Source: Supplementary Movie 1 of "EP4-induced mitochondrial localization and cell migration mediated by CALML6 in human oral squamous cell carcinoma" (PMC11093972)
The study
The authors work with cultured human oral cancer cells and normal oral cells, and with mouse models, to ask what signalling through EP4 does in these cells, including to their migration.

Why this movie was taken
It is the time-lapse of a scratch wound assay comparing a normal and a cancer cell type. Confluent monolayers in 24-well plates were scratched with a 1000 µl pipette tip, washed, and imaged in bright field; there is no fluorescent marker. Four panels side by side, left to right as labelled: HGnF (human gingival fibroblasts) CTRL; HGnF with ONO-AE1-437, an EP4 agonist (1 µM); HSC-3 (human oral squamous cell carcinoma line) CTRL; HSC-3 with ONO-AE1-437. The cell-free strip in each panel is the scratch. The assay was scored from images at 0 and 10 h, but the movie has no clock, and its frame interval, total duration and scale are not given. Many frames are repeats (about 48 distinct of 304).

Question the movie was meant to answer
Does the EP4 agonist affect migration into the scratch, and how do the two cell types compare?

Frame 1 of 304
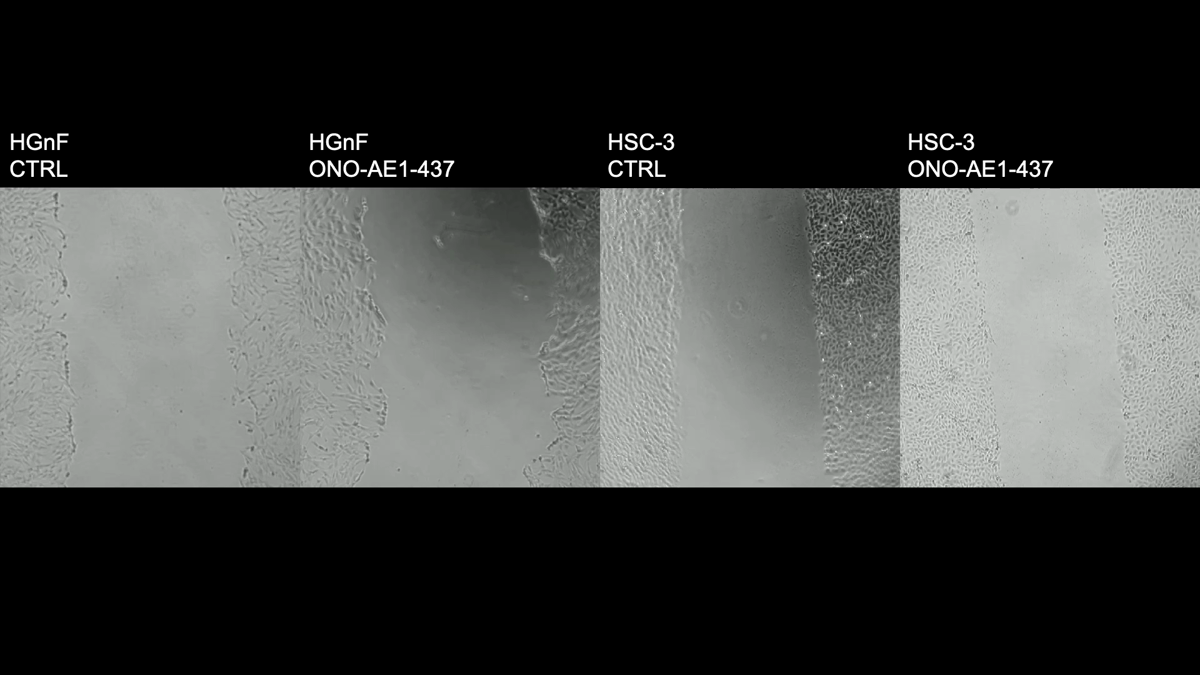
Each panel shows a confluent sheet that has just lost a strip of cells, so the cells along the two margins now have a free edge. Normally such cells polarise toward the open space, push out actin-driven lamellipodia, grip the substrate through integrins and pull forward. Fibroblasts tend to do this as loosely connected individuals, while carcinoma cells that keep their cell-cell junctions often advance as a sheet.

The experiment asks whether EP4 tunes this response. EP4 is a prostaglandin E2 receptor, classically coupled through Gs to cAMP, and it can also feed into PI3K signalling. ONO-AE1-437 activates it directly, and the outcome could differ with receptor level and downstream wiring in each cell type.

At this point no closure is evident: all four strips are essentially empty. The HGnF are elongated and loosely aligned, and their margins are ragged with clumped material, probably cells torn or rolled back by the tip. The HSC-3 are small and tightly packed like cobbles, with straighter margins and no obvious broad protrusions at this resolution. The HGnF gaps start wider than the HSC-3 gaps, so the fair comparison is how far each edge advances. Shading across the middle panels reflects illumination, not cell state.

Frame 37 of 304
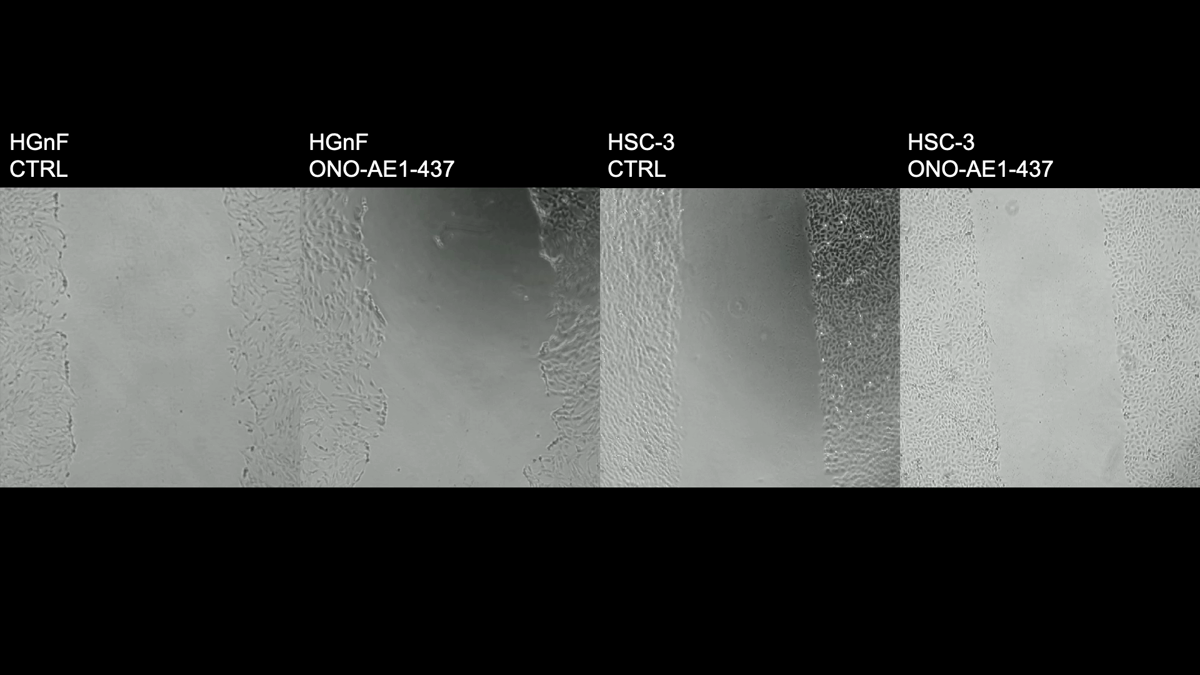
None of the four cell sheets has moved detectably: the HGnF margins keep the same ragged outline and clumps, even in the close view of the agonist-treated edge, and the HSC-3 borders stay where they were, with no new protrusions and no cells entering the gaps. EP4 stimulation therefore shows no visible effect yet in either cell type.

This stillness should not be read as a biological lag. Because the movie has many repeated frames and no clock, little or no real time may have passed. If time did pass, the edge cells could still be rebuilding their actin and adhesions after the scratch, changes too fine to see at this magnification; in other cells, Gs-coupled receptors raise cAMP within minutes, well before an edge shifts measurably. For now these margins simply serve as the baseline for later advance.

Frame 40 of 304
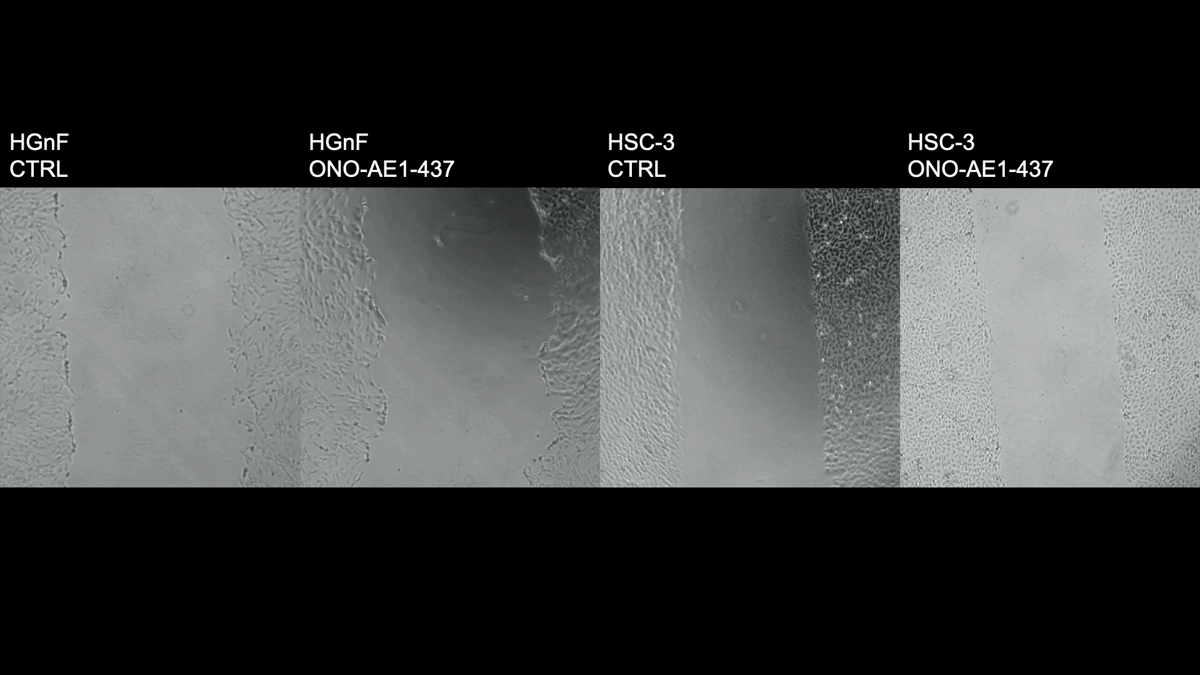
All four cell sheets are still holding their margins. Along the agonist-treated HGnF edge, where any difference should be easiest to see, the same clumped, folded cells sit in the same places, and the fibroblasts behind them keep their positions and orientation; the HSC-3 borders are equally unchanged with and without agonist. The slight dimming is shared by all four wells while every cell stays in place, so it is a change of picture brightness, not cells spreading or altering their shape.

This adds no evidence for or against an EP4 effect. Moving an edge requires repeated cycles of protrusion, new adhesion and rear release, and cells matching this closely in every well are almost certainly the first time point still being shown. Receptor signalling to cAMP could already be under way in the treated cells, but bright field cannot report it.

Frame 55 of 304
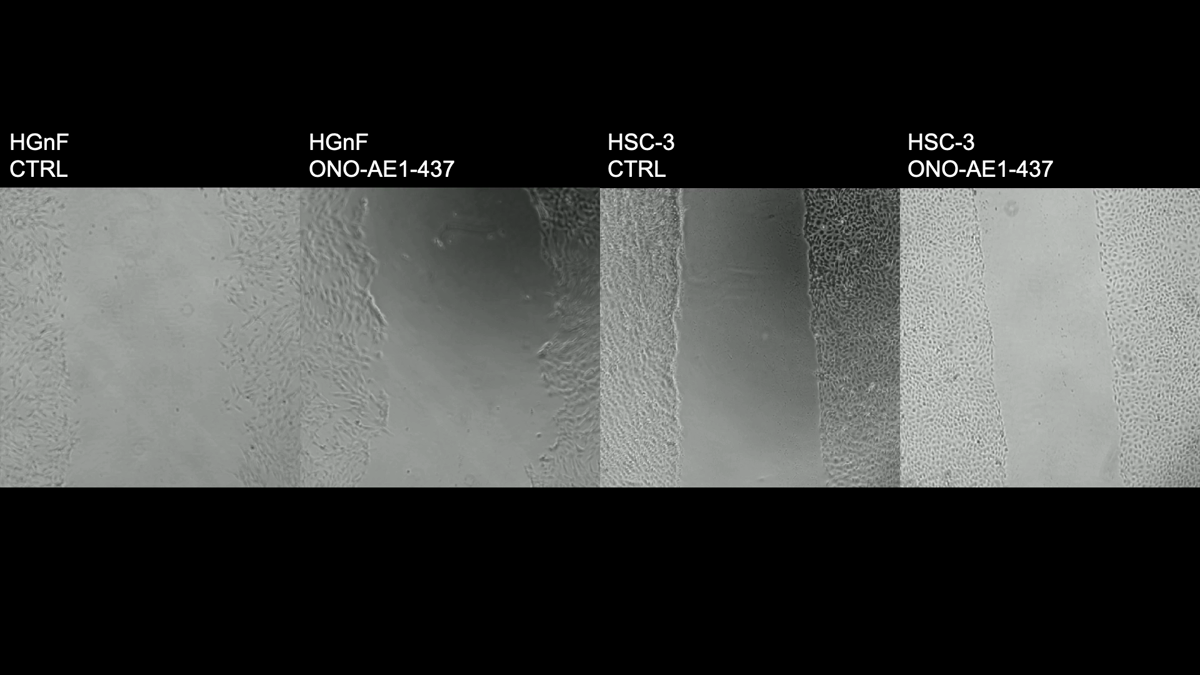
The wounded sheets have begun to respond: the margins held still at first, then were reorganised by this frame, probably the first real time step after a run of repeats. The HSC-3 sheets behave as joined epithelia in both wells. Without agonist, a continuous, gently wavy rim now lines the edge and each front has crept in by about half a cell width; with agonist, both fronts have gained slightly more, up to about a cell width, again without cells breaking away. The leading cells are probably re-adhering and extending lamellipodia while junctions keep their neighbours in step.

The HGnF margins have lost most of their dark clumps and look softer. Folded cells may have respread or detached, but their fronts have barely advanced. Contrast changed across whole panels, so refocusing may account for part of the rim, the lost clumps and even some of the apparent HSC-3 gain.

With advances this small, no EP4 effect can be separated from ordinary variation in either cell type.

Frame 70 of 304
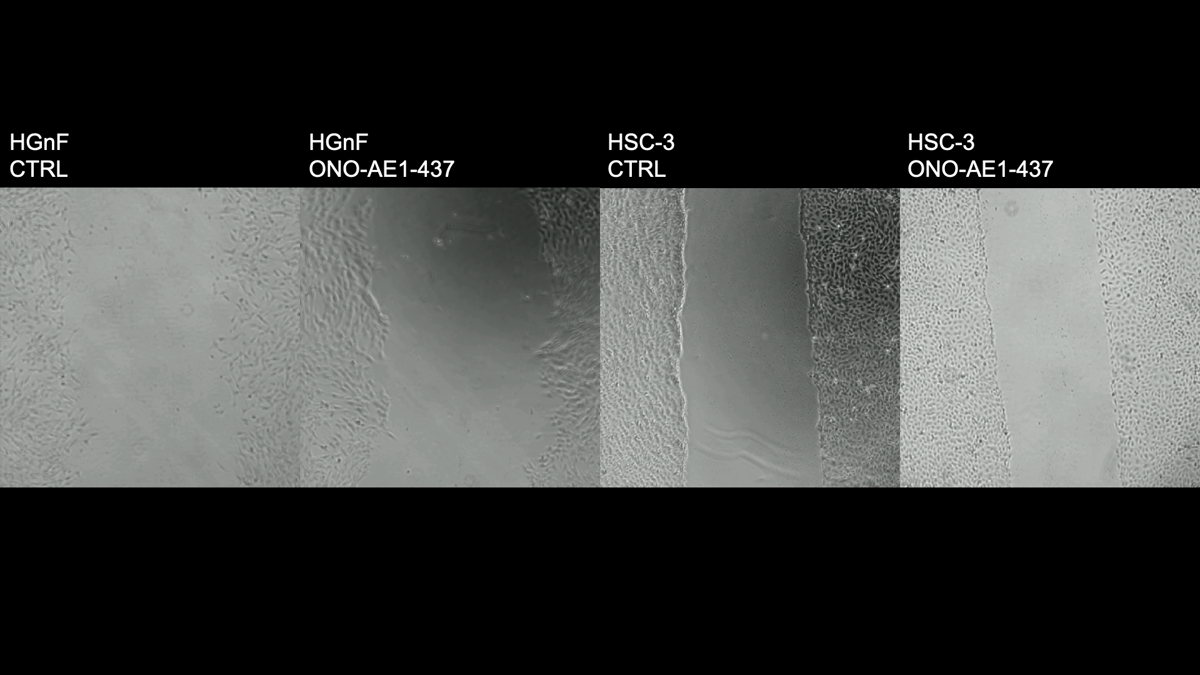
The two cell types are now opening up their wounds in different ways. In the HGnF control, fibroblasts leave the margin one by one: the border has loosened into scattered, elongated cells on both sides, some well ahead of their neighbours, as expected of motile cells with weak cell-cell junctions. The agonist-treated fibroblasts put out only a few pointed cells from a more coherent front, though this margin began thicker and more folded, so the difference cannot yet be credited to EP4.

The HSC-3 control edge has moved inward by about a cell width or less on each side, keeping its continuous rim. Junctions probably make the front cells pull their followers along. With agonist, HSC-3 advance is similarly small.

More compact, rounded cells now dot both HSC-3 sheets, clearest in the control; they could be dividing, dying or detached cells. All this change arrived in one late step after repeated frames, so it gives no speed.

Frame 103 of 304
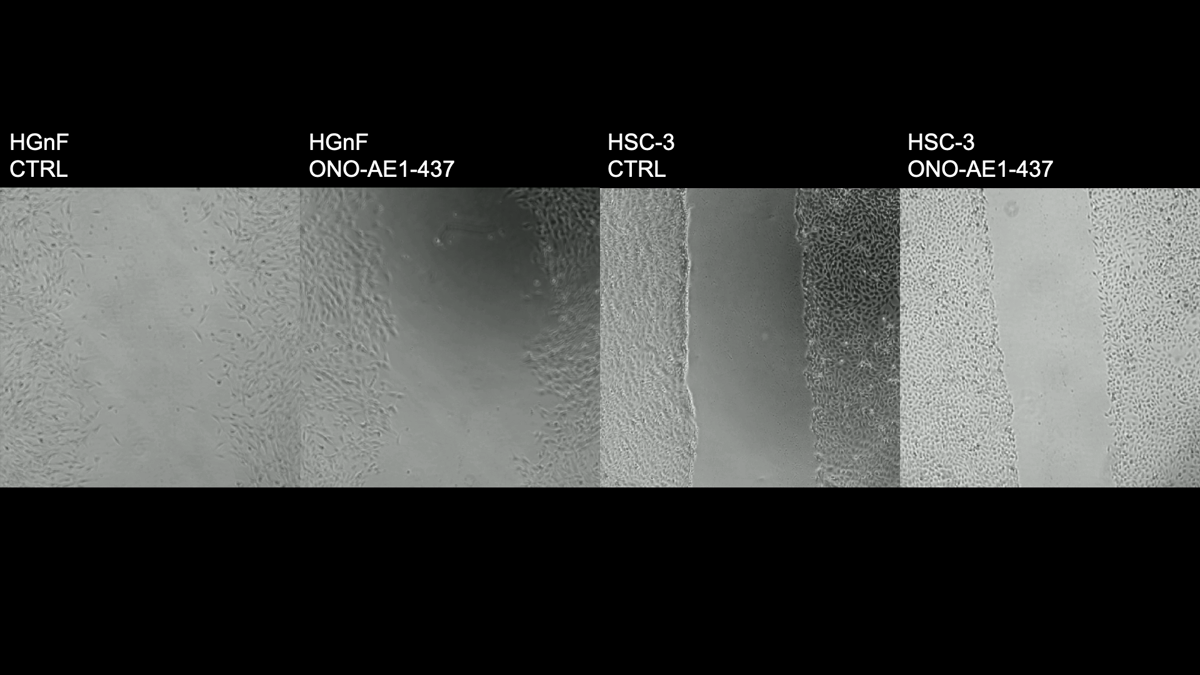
Both cell types keep migrating, each in its own style. In the HGnF control, more elongated fibroblasts crawl singly into the gap, some well ahead of the thinning margin. The agonist-treated fibroblasts now loosen too: their folded front breaks into separate, aligned cells and both margins creep inward. That weakens the contrast drawn earlier, since the coherent front may have been a fold that took time to respread rather than an EP4 effect.

The HSC-3 sheets still advance as continuous fronts, by about a cell width or less, with and without agonist. In the control, one stretch of edge now bulges ahead while staying attached, probably a few more protrusive cells held by junctions. Behind it the packed cells rearrange, so movement is not confined to the front row. Bright rounded cells there appear and vanish between steps, which fits brief mitotic rounding, though loose cells drifting over the sheet could look the same.

No agonist effect is clear in either type.

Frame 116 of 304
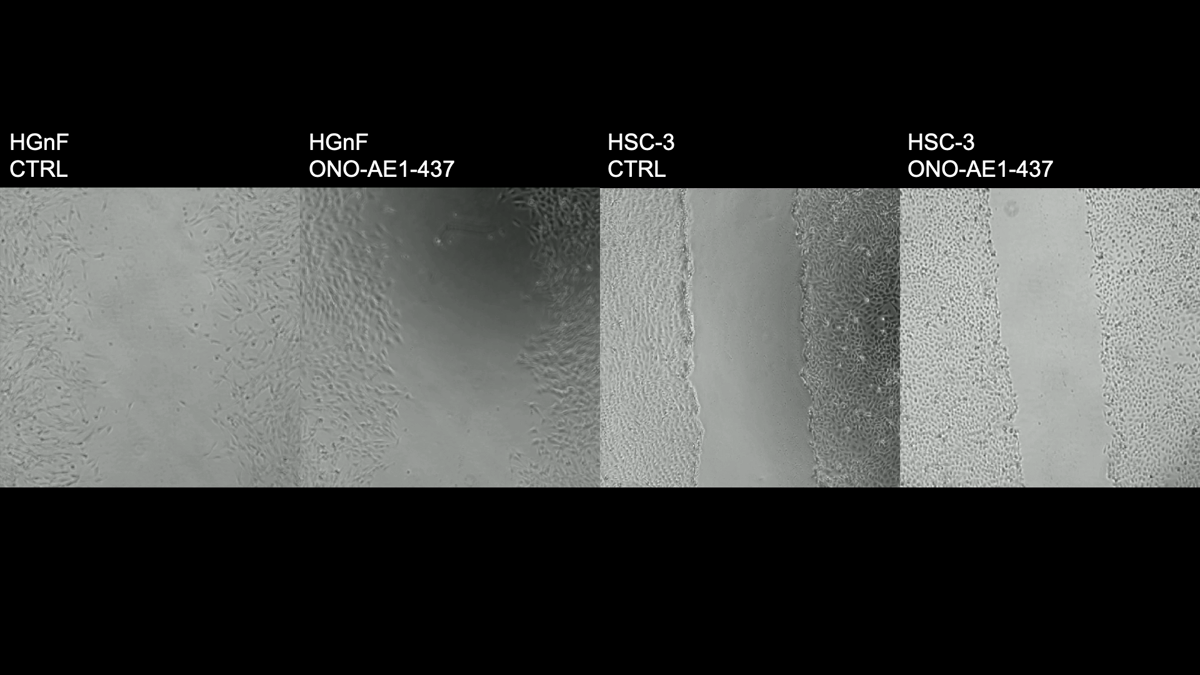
The fibroblasts keep invading as individuals while the carcinoma sheets creep in as joined fronts. In the HGnF control, elongated cells on one margin have moved further in and filled the space behind the earlier scouts, so the thin front is being populated from behind. The agonist-treated HGnF also inch inward on both sides, still more aligned and closely spaced.

Both HSC-3 wounds narrow slightly, by roughly a cell width or less per edge. In the control, the smooth rim has become scalloped, with small lobes along both margins, and the earlier bulge still leads without detaching. Neighbouring cells are probably protruding and retracting out of step while junctions limit how far any one can go; a focus change may exaggerate this texture. The agonist-treated HSC-3 fronts may have gained marginally more, but the difference is too small to assign to EP4.

Bright rounded cells in the control sheet again change position and number, so mitosis and loose cells both remain possible.

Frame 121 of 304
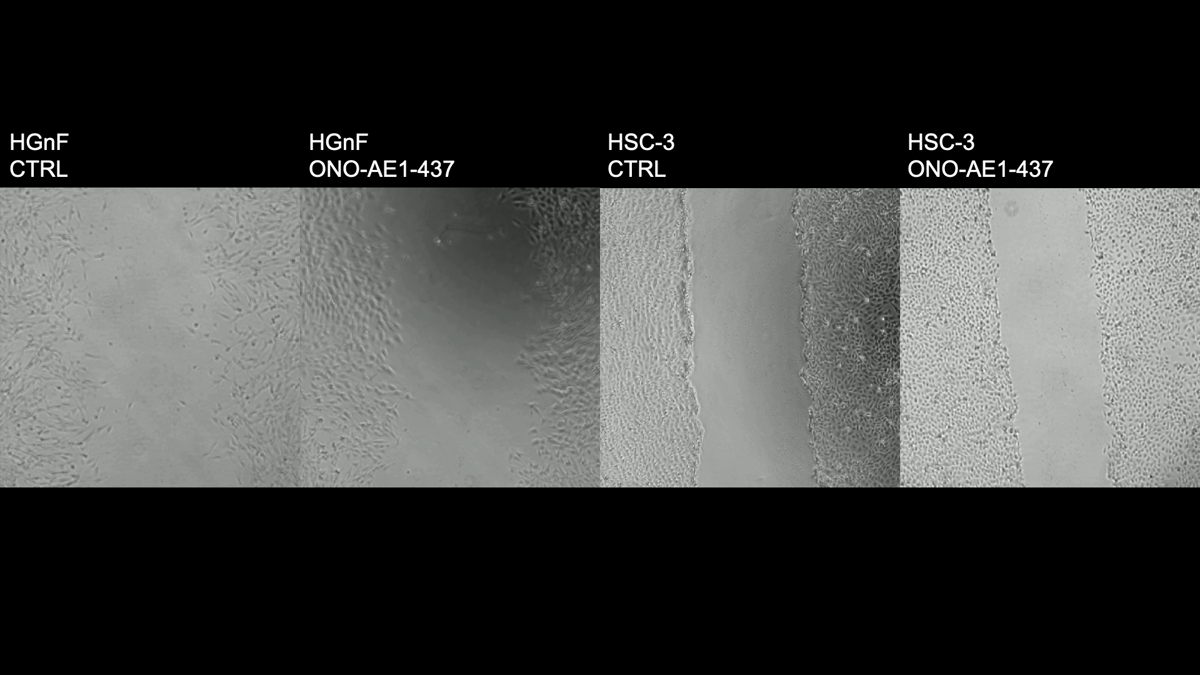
None of the four cell populations has moved over this interval. In the HGnF control, where single-cell crawling should show first, each scout fibroblast ahead of the margin keeps the same position, shape and orientation, and so do the cells packed behind it. The agonist-treated fibroblasts, the scalloped HSC-3 control edges and both agonist-treated HSC-3 fronts are equally unchanged, and even the bright rounded cells in the HSC-3 control sheet stay where they were.

Migrating cells seldom all pause together, down to loose or rounded ones, so this is almost certainly one time point shown repeatedly rather than a halt in migration. It therefore says nothing about speed, about whether the rounded cells are dividing, or about EP4. The biological state is still that of the last step: fibroblasts dispersing singly, carcinoma sheets advancing slightly as joined fronts, and no clear agonist effect in either type.

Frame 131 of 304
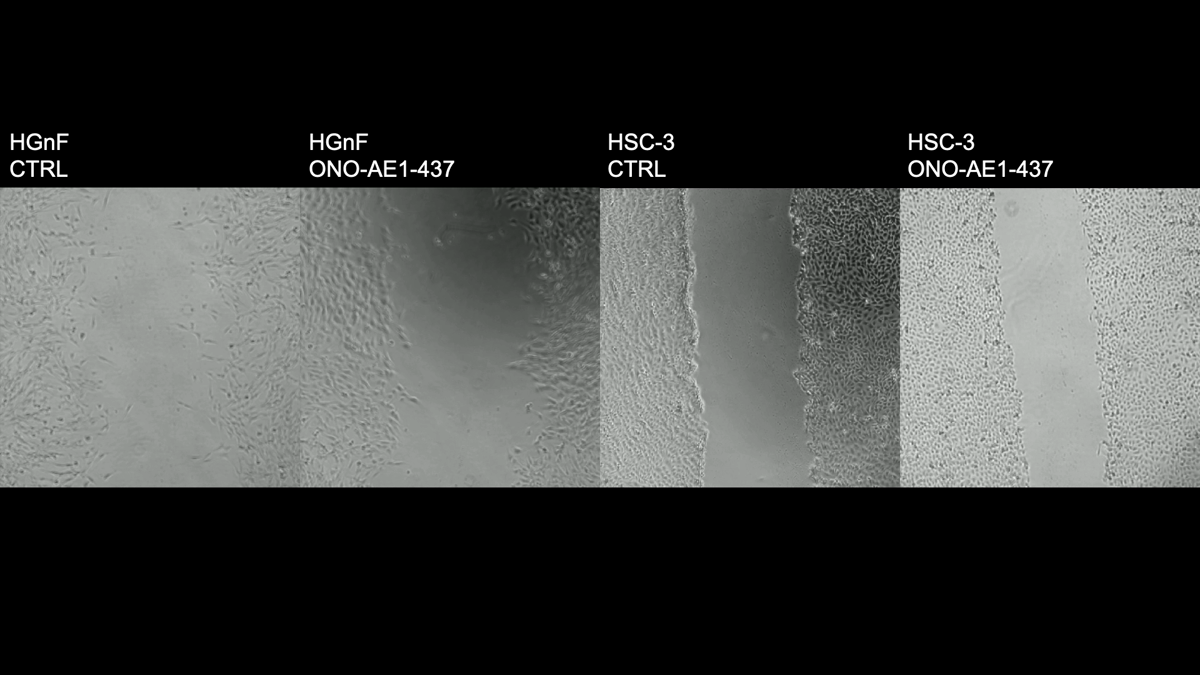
The carcinoma sheets resume closing as joined fronts, and the two HSC-3 wells do so equally: with and without agonist the gap narrows by a similar amount, roughly two thirds of a cell width at each margin, and both fronts stay coherent. This matched step gives no sign that EP4 activation speeds carcinoma advance, and the slightly larger treated gain in the step before is not repeated.

In the HSC-3 control, the lobes become more pronounced, most clearly along one edge, and remain attached. Probably small groups of front cells protrude strongly while junctions and contractility hold back the stretches between them. The sharper cell outlines and fewer bright rounded cells coincide with a contrast change, so they cannot be read as a change in cell division.

The control HGnF scouts crawl further into the gap, mostly as separate cells. The agonist-treated fibroblasts also advance, with aligned groups forming pointed projections and a few cells leading. EP4 activation therefore does not stop their migration, and there is no clear sign that it speeds it.

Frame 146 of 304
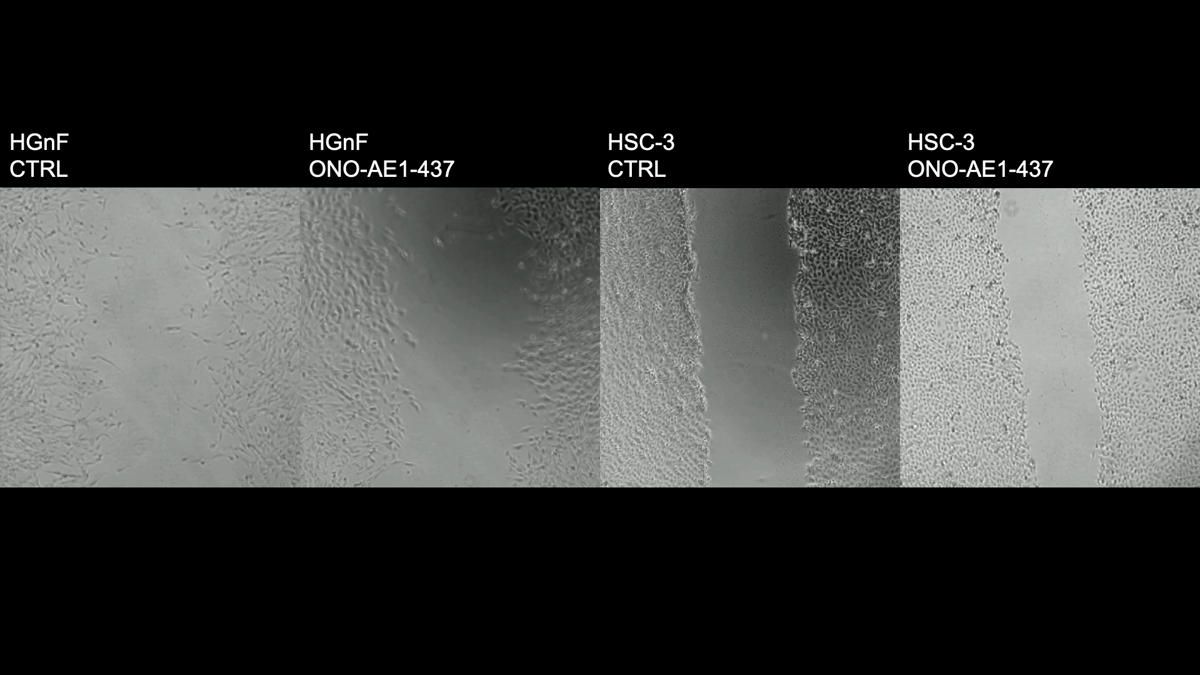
The agonist-treated HSC-3 fronts now gain ground on the control: their wound narrows about twice as much, by nearly a cell width per edge against about half a cell width. They become slightly more uneven as they move, with shallow lobes but no escaping cells. This would fit EP4 promoting carcinoma advance, but it is one step in single wells and needs to persist.

The HSC-3 control margins stay as uneven as before. One pointed lobe broadens into a blunter, still attached bulge, while a lagging stretch on the opposite edge hardly moves. The cells flanking the tip of the lobe probably move up beside it, so a leading group is joined by its neighbours, but the margin as a whole is not straightening.

The control fibroblasts keep changing position and spreading singly into the gap. In the agonist-treated HGnF, a few elongated cells at the tips of the aligned projections now stand more clearly apart from the cells behind, so these fibroblasts can still disperse with EP4 activated. Neither cell type's treated front is yet far enough ahead to settle the question.

